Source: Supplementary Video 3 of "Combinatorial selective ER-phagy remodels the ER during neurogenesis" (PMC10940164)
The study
The authors turn human embryonic stem cells into neurons in culture (iNeurons, by inducing NGN2) and study how the endoplasmic reticulum (ER) changes during this conversion. They ask what autophagy and individual ER-phagy receptors, ER membrane proteins that can bind ATG8 proteins such as LC3B, contribute.

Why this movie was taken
Axons of these neurons can have dilated regions rich in ER. This live movie shows one such region in the axon of a wild-type iNeuron. TEX264-GFP (green) is an ER-phagy receptor that can label the ER broadly and also form puncta; mCherry-LC3B (magenta) marks autophagosomes. Three panels show the same field: merge (left), TEX264-GFP (middle), mCh-LC3B (right); overlap looks whitish in the merge. The methods give one image every 30 s for 30 min in day-30 neurons, but the age and interval are not stated for this clip; 22 frames, no clock, playback 2 frames per second. Scale bar 5 µm.

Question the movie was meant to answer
How are the ER-phagy receptor and LC3B distributed in and around a dilated axon region, and how does this change over time?

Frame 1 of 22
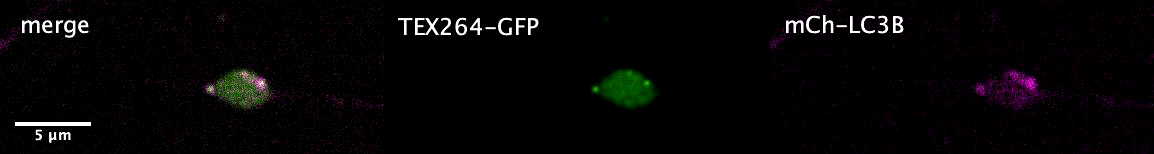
This axonal swelling, about 3.5 µm long, is probably a local store of ER. TEX264-GFP fills it but is undetectable in the neighbouring shaft, which shows only as a faint LC3B trace on one side. In other neurons a thin tubular ER runs continuously along the axon (PMC5576921, PMC7025499), and this display cuts dim TEX264 signal to black, so the shaft ER is probably present but carries far less receptor than the swelling.

TEX264 is an ER membrane protein whose cytosolic tail binds ATG8 proteins. In other cells it gathers at ER sites where a phagophore, coated with lipidated LC3B, encloses a piece of ER for delivery to lysosomes. In neurons, autophagosomes commonly form in distal axons and travel toward the soma on dynein. The movie therefore asks whether receptor and LC3B meet at this ER store, and whether such structures stay, form or leave.

Both states of TEX264 are already present: the broad ER pool and compact puncta. One punctum sits where the swelling tapers into the axon, and another at the opposite shoulder; both coincide with LC3B, which also forms a weaker patch along the same edge. These are probably ER-phagy intermediates or autophagosomes carrying ER. One frame cannot tell whether they formed here or arrived from elsewhere, and the axon's polarity is not marked.

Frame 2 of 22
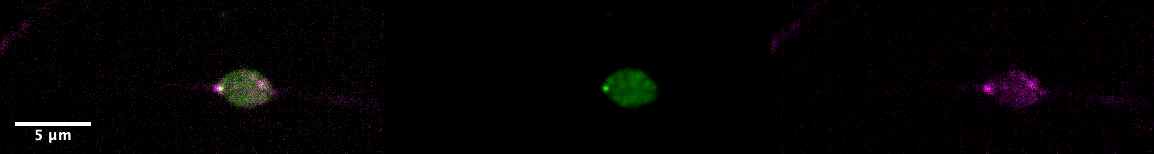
The receptor-LC3B structure at the neck of the swelling persists as one unit and now sits closer to the ER store: the TEX264 punctum has shifted roughly 0.5 µm toward the dilation, and the LC3B spot has moved with it. Staying together through the shift supports both proteins being on the same structure, probably an autophagosome or forming phagophore carrying ER, rather than two that overlapped by chance. So small a step could be short motor-driven motion, tethered jiggling or a slight change in the swelling's shape, so it does not show directed transport.

At the opposite shoulder, the TEX264 punctum no longer stands out from the broad ER pool, while LC3B remains there in weaker spots. That structure may have moved out of focus or dispersed; one interval cannot show that its cargo was degraded. The ER pool itself still fills the swelling. Faint LC3B now marks the shaft on both sides, placing the dilation along a continuous axon.

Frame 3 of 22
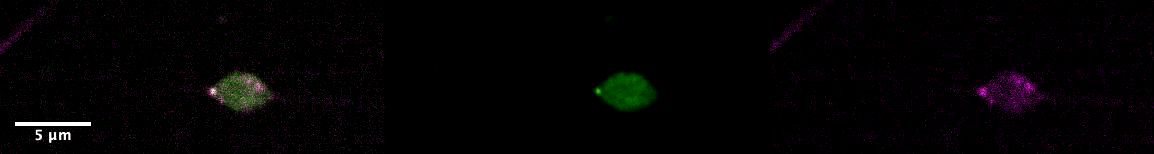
The receptor-LC3B structure at the neck stays with the ER store but reverses its last move, stepping about 0.5 µm back out toward the shaft. This back-and-forth fits a tethered or confined structure better than steady transport along the axon. The ER store changes shape with it: the swelling goes from an oval to a more spindle-like form, and its TEX264-bearing membrane now tapers out to the punctum. The structure may therefore still be attached to the ER, or membrane and punctum may both be moving as the axon itself deforms.

LC3B lay slightly outside the TEX264 peak before and now overlaps it almost fully. If the channels were recorded in sequence, motion between exposures could explain that offset, so it need not mean LC3B was newly recruited.

At the opposite shoulder, the LC3B patch persists without a distinct TEX264 punctum. A weak LC3B spot on the edge near the neck is too faint to call a new autophagosome.

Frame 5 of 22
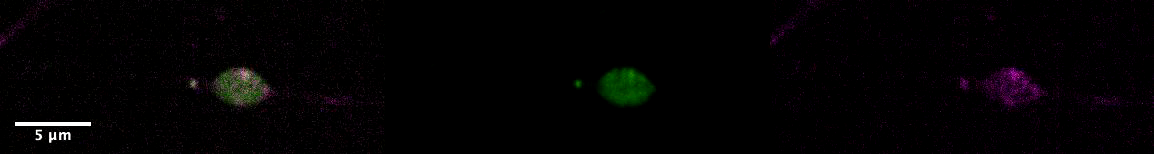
The receptor-LC3B structure separates from the ER store. It first steps about 0.5 µm back against the swelling, then in a single interval moves roughly 1.8 µm out along the shaft, leaving a gap with no detectable TEX264. TEX264 and LC3B make this jump together, which strengthens the case for one autophagic structure carrying receptor-bearing ER. My earlier preference for tethering now looks weaker: the structure was at most loosely held. Motor-driven movement along axonal microtubules is the likely cause, but one jump does not establish sustained transport, and without marked polarity we cannot say whether it heads toward the soma. A thin ER tubule too dim to detect could still connect it. Both signals are dimmer after the jump, perhaps from a focus change.

The large ER pool stays put. LC3B at the far shoulder fades, while the LC3B patch higher on the same edge, present since the start, weakens and then brightens again with slightly raised TEX264. This looks more like an existing structure changing or refocusing than a new one forming. In the opposite shaft, a weak, elongated LC3B patch without detectable TEX264 lies where it lay in the first two frames, so it is probably a stationary autophagosome with other cargo or local cytosolic LC3B.

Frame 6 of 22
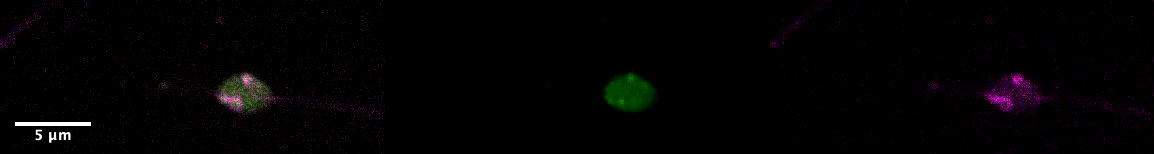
The separated receptor-LC3B structure continues away from the ER store. A faint spot in both channels now lies about 2 µm farther out along the shaft, in line with the previous jump. Two similar steps in one direction favour motor-driven transport along the axon over random jitter, although the spot is so dim that its identity rests on its position and on the presence of both markers. The dimming could be focus loss, so it does not show cargo breakdown.

Meanwhile, LC3B concentrates at the ER store itself. The patch on its side becomes slightly brighter and more compact, with a small TEX264 punctum beside it, and a new elongated LC3B patch with a weak TEX264 focus appears at the neck the first structure left. This new patch carries more LC3B than the structure that departed. These may be phagophores assembling on the ER, or autophagosomes that arrived or came into focus between frames. Most TEX264 remains in the broad ER pool, so only small parts of this store appear engaged. In the opposite shaft LC3B persists, now reaching farther along the axon rather than forming a single patch.

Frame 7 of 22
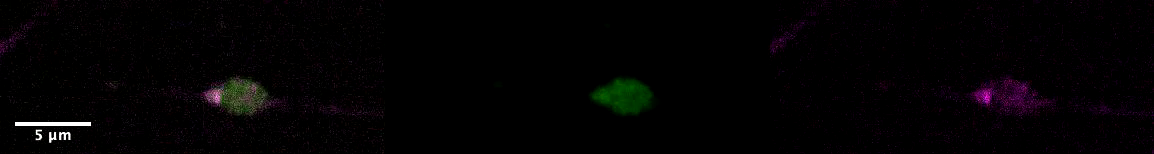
A second receptor-LC3B structure takes up position at the neck the first one left. The elongated LC3B patch there is now one compact spot about 1 µm farther toward the shaft, and TEX264-bearing membrane tapers out to meet it, much as it did before the first departure. The patch has probably shifted and condensed into this spot, either as a phagophore rounding up on ER or as an autophagosome about to enter the shaft. The LC3B patch on the swelling's side is lost, leaving only weak signal inside the store; it may have moved, merged with the neck structure or left focus.

The first structure apparently keeps travelling outward: a faint spot with both markers lies about 3.3 µm beyond its last position. This third consecutive outward step, longer than the earlier ones, strengthens the case for motor-driven transport, although the spot's dimness keeps its identity provisional. The broad TEX264 pool remains, with no obvious depletion.

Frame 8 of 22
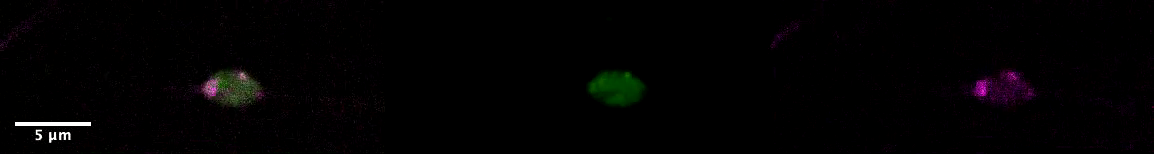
The second receptor-LC3B structure stays docked at the neck instead of following the first into the shaft. The ER store has pulled in around it: the taper of TEX264-bearing membrane has shortened, the swelling is more rounded, and LC3B lies against its end. The swelling and neck structure also moved sideways together by roughly 0.6 µm, so the axon itself probably shifted. The structure is therefore held at the store for now, through an ER connection or because no motor has yet engaged productively.

At the upper shoulder, a compact TEX264 punctum now coincides with LC3B, and a weaker LC3B spot without a clear TEX264 peak marks the opposite neck. LC3B thus occupies several discrete sites at the store's edge, while most TEX264 remains in the broad pool. These sites may be newly assembling phagophores, or existing structures that moved or came into focus.

The travelling first structure is no longer detectable. LC3B in the shaft has faded too, so a focus change could hide it.

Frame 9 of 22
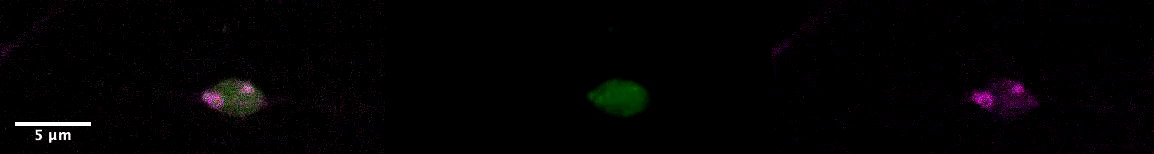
Both receptor-LC3B sites stay attached to the ER store as the swelling moves sideways by about 0.6 µm, roughly the size of the shift in the last interval. The neck and shoulder structures keep nearly the same places relative to the ER, so the axon or the whole field moved and neither structure was transported.

At the neck, the LC3B spot becomes an elongated patch along the store's edge, and TEX264-bearing membrane again tapers into it, ending in a small punctum at the tip. The second structure is still held there; the change could be a phagophore extending over ER, two structures side by side, or one that has turned.

At the upper shoulder, LC3B persists as a slightly broader patch, while its TEX264 punctum now blends into the broad pool. As TEX264 foci have come and gone here before, this does not show cargo loss. LC3B at the opposite neck weakens, and no structure is seen leaving along the shaft.

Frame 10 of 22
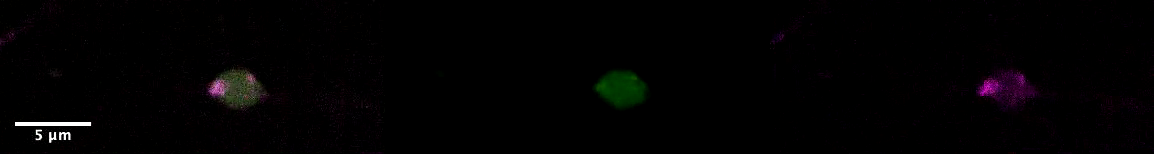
The second receptor-LC3B structure stays docked at the neck of the ER store and becomes more compact: its LC3B patch, elongated along the store's edge in the last frame, is now a rounder spot at the tip. The TEX264-bearing taper behind it has shortened, and the swelling is rounder again. The store has now alternated between tapered and rounded while holding this structure, so the elongated patch was more likely turning or being pulled than a phagophore steadily extending over ER.

Far out along the shaft, the first structure has probably come back into view. A faint spot with both TEX264 and LC3B lies about 10 µm from the neck, some 4 µm beyond the first structure's last position, after two frames in which nothing was detectable there. A fainter TEX264 speck with little or no LC3B lay near this place in the opening frames, so the identity remains provisional.

At the upper shoulder, LC3B persists as a weaker, smaller spot right at the edge, without a clear TEX264 focus. It may have dispersed or tilted out of focus; fusion with a lysosome cannot be judged without a lysosomal marker.

The swelling moved sideways by about 0.6 µm again, and a neighbouring LC3B-bearing process shifted similarly, which favours drift of the whole field. The TEX264 pool keeps its extent but has dimmed gradually, by about 30% since the start, as bleaching would do.

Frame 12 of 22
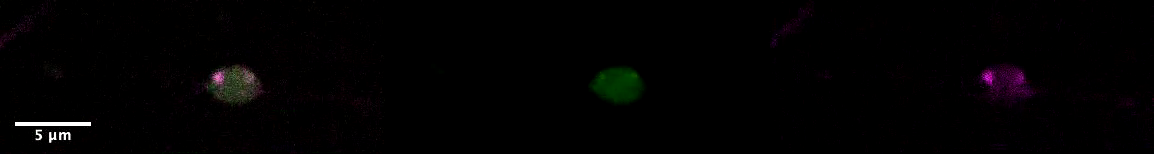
The second receptor-LC3B structure leaves the neck but stays with the ER store, moving along its edge instead of entering the shaft. Its LC3B patch first elongates inward along the axon's axis, then becomes a smaller, compact spot about 0.5 µm around the near shoulder, with a weak TEX264 focus beside it. The neck tip is left with TEX264-bearing membrane but little LC3B, so that taper can exist without the autophagic structure sitting on it. This weakens my earlier suggestion that the structure was about to depart. It is probably a mobile structure confined by the crowded ER, or two overlapping ones of which one has dimmed; rotation of the swelling could contribute.

At the upper shoulder, LC3B spreads out, then persists as a broader patch with a small TEX264 focus, arguing against simple dispersal of that site.

The doubly marked spot far along the shaft stays at about the same place, so it has paused there. A second speck with TEX264 but no detectable LC3B is now resolved about 0.6 µm from it, which fits the first structure having stopped beside the speck seen at the start. The broad TEX264 pool remains, and no new structure is seen leaving.

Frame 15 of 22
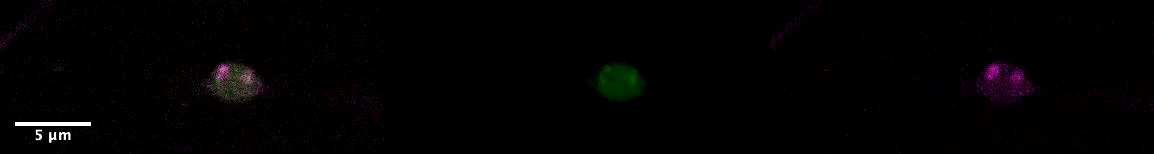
The second receptor-LC3B structure keeps roaming the edge of the ER store and still does not enter the shaft. It first swings back toward the neck as the swelling stretches into a lemon shape. It then spreads along the near side as the store rounds up, and finally gathers into a spot higher on the near shoulder, away from the neck, with a small TEX264 focus at the same place. This reversal supports confinement by crowded ER or short opposing motor pulls over directed export, although rotation of a deforming swelling could carry it too.

The upper-shoulder site persists throughout. LC3B there becomes more compact and lies slightly further inward, now with a clearer TEX264 focus, which supports a lasting association with receptor-bearing ER. The two sites end about 1.7 µm apart but remain separate, so there is no sign of fusion.

Weak LC3B remains at the opposite neck, and the faint doubly marked spot far along the shaft stays where it paused. The TEX264 pool keeps its extent and dims by about 10%, continuing a steady decline since the start that fits bleaching, so the sites may hold or process ER, but intensity cannot show how much is cleared.

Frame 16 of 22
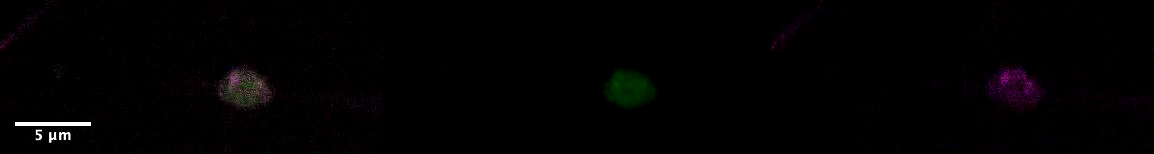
Both receptor-LC3B sites keep their places on the ER store but become fainter and less compact. The second, roaming structure is still the most LC3B-rich spot, at nearly the same point on the near shoulder, with TEX264 raised beside it. The upper-shoulder site on the far side dims as well, and weak LC3B now runs along the edge between the two. Because both fade together within one interval, and TEX264 also drops more than its usual step, a shared cause such as the store rotating or moving slightly out of focus is more likely than separate disassembly, or fusion with lysosomes, at each. Spreading of LC3B along ER at the edge is possible, but the signal is too weak to show it.

The swelling also shifts by roughly 0.8 µm, while a neighbouring LC3B-bearing process and the paused spot far along the shaft move 0.3 µm or less. The swelling itself therefore moved within the axon or with a locally bending axon, which makes a change in its tilt or focus plausible. TEX264 still fills it, so receptor-bearing ER is retained even when the autophagic sites are hard to resolve. No structure is seen leaving along the shaft.

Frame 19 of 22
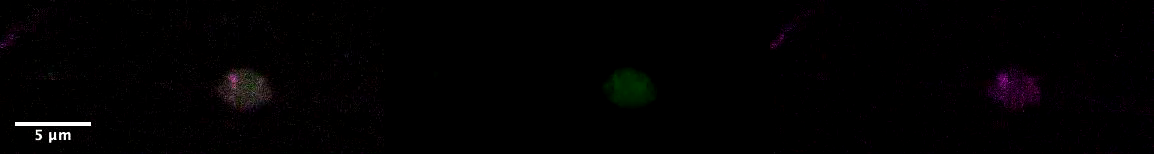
The second, roaming receptor-LC3B structure proves to be the lasting one. At the near shoulder LC3B regains a bright, compact spot one frame after the last note, with a TEX264 focus almost exactly on it. It then dims and partly recovers at the same place on the ER store, with a short inward extension. This rapid recovery argues against disassembly or lysosomal degradation and fits a structure rotating or moving in and out of focus. By the end TEX264 is only slightly raised beside it, so the site's enrichment in LC3B is clearer than its enrichment in receptor.

The upper-shoulder site on the far side does not recover in the same way. Its LC3B is no longer distinct for two frames and only a weak trace returns, although TEX264 stays slightly raised there in the first of them. The autophagic structure may have dispersed, moved or stayed out of focus; no discrete structure is seen leaving along the shaft.

The store keeps its size and position. Its TEX264 signal falls by about 15%, at the same steady rate as before, so bleaching explains it at least as well as ER clearance.

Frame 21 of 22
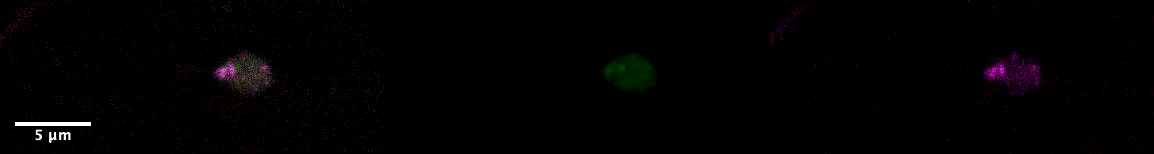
LC3B regroups strongly at the neck of the ER store, the one the first structure left, after a brief dispersed phase. The compact near-shoulder spot first weakens, and LC3B forms two broad patches near opposite ends of the swelling, the stronger one back at the far, upper shoulder. One interval later, the neck carries a bright, two-lobed LC3B structure about 1.3 µm long, while the far end keeps only weak LC3B. TEX264-bearing membrane now bulges into the bright end and forms two small foci, one toward the tip and one just inside the inner LC3B lobe. The receptor is therefore again locally concentrated with or beside LC3B.

The two lobes could be neighbouring autophagosomes gathered at the axon exit, or one elongated structure curving around ER. The second, roaming structure has occupied this neck before, so its return from the near shoulder is the simplest source of at least one lobe. The swelling also shifts by about 0.9 µm in this interval, much more than a neighbouring process, so rotation or refocusing could have brought LC3B into view; local recruitment remains possible. The broad TEX264 pool persists, and nothing visibly enters the shaft.

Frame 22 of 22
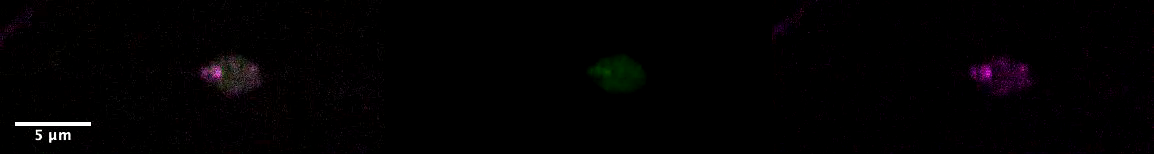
The two-lobed LC3B structure stays at the neck of the ER store and resolves more clearly into two parts, which favours neighbouring autophagosomes, or forming ones, over one structure curving around ER. The inner part remains a compact, LC3B-rich spot, while the outer part is dimmer and now sits about 0.9 µm farther toward the shaft, with a weaker gap between them; the lobes were only about 0.5 µm apart one interval ago. TEX264-bearing membrane narrows into this end and keeps a focus near the inner part. The outer part could be starting to leave as the first structure did, but it has not detached, and one step does not show transport. Most of the structure's roughly 0.8 µm shift is shared with the swelling; only the extra outward step of the outer lobe, about 0.4 µm, is its own.

Across the clip, the broad TEX264 pool keeps filling the store while LC3B repeatedly gathers at small sites along its margin, with one apparent departure early on. TEX264 brightness falls steadily to under half its starting value, as bleaching would do, so loss of ER cannot be read from it. The pattern fits selective engagement of small ER portions, but the movie shows neither lysosomal delivery nor clearance of the store.

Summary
The axonal swelling stores a large pool of TEX264-bearing ER, while LC3B marks a few small sites, mostly at its margin, that are probably autophagosomes or forming phagophores. Times assume the 30 s interval in the methods, which is not confirmed for this clip.

At 0 min, compact TEX264 puncta coincide with LC3B at one neck and the opposite shoulder. By 2 min (frame 5), the neck structure separates with both markers. Faint spots at 2.5–3 min suggest it travels outward, probably by motor transport. From 4.5 min (frame 10), a similar spot sits paused about 10 µm from the neck. By 2.5 min LC3B has built up at the vacated neck, where a second structure settles by 3 min. From 3.5 to 7 min, it moves between the neck and the near shoulder without leaving, while a weaker site persists at the far shoulder. Both fade at 7.5 min (frame 16). The near-shoulder site then recovers intermittently, whereas the far one nearly disappears before briefly brightening at 9.5 min (frame 20). By 10–10.5 min, a two-part LC3B structure occupies the neck used for the early departure, and its parts move from about 0.5 to 0.9 µm apart. TEX264 dims steadily to under half its starting brightness, which fits bleaching, so clearance is not shown.

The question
The movie answers partly. TEX264 fills the dilation and forms small puncta; LC3B concentrates at a few sites, mainly at the margin, some overlapping TEX264 puncta (frames 1, 6, 15, 17, 21). The broad ER pool stays in place, whereas LC3B sites move, change shape, fade and reappear. Frames 5–7 show one doubly marked structure leaving along the axon at 0.06–0.11 µm/s, slow beside the 0.46 µm/s average for retrograde autophagic vesicles in rat optic nerve (PMC11134632), so it probably paused between frames. Its identity is provisional because it dims and is undetectable in frames 8–9. The movie cannot distinguish autophagosome formation from arrival or refocusing, and shows neither lysosomal delivery nor whether TEX264 drives capture. It follows one dilation in one cell.

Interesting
1. LC3B structures repeatedly occupy the same neck (frames 1–4, 7–11, 21–22), where the only apparent departure began. This could be a polarised exit, or a place where traffic stalls. The recurrence is fairly clear, its meaning uncertain. Microfluidic chambers that orient axons, plus dynein inhibition, could test it.

2. LC3B sites vary in TEX264 enrichment; some lack a distinct receptor focus. They could hold ER captured by another receptor, or different cargo. Confidence is low, because focus and sequential exposure could cause mismatches. Simultaneous volumetric imaging with a luminal ER marker and other receptors, or correlative electron microscopy, would identify the contents.

3. The store alternates between tapered and rounded shapes and sometimes shifts by 0.7–0.9 µm more than its surroundings do (frames 16, 21). Its taper often meets an LC3B site, though it also occurs with little LC3B (frame 12). Motors may pull ER and autophagosomes together, or the swelling may rotate. The shape change is clear, the cause a guess. Fast 3D imaging with labelled microtubules and acute motor inhibition could separate these.

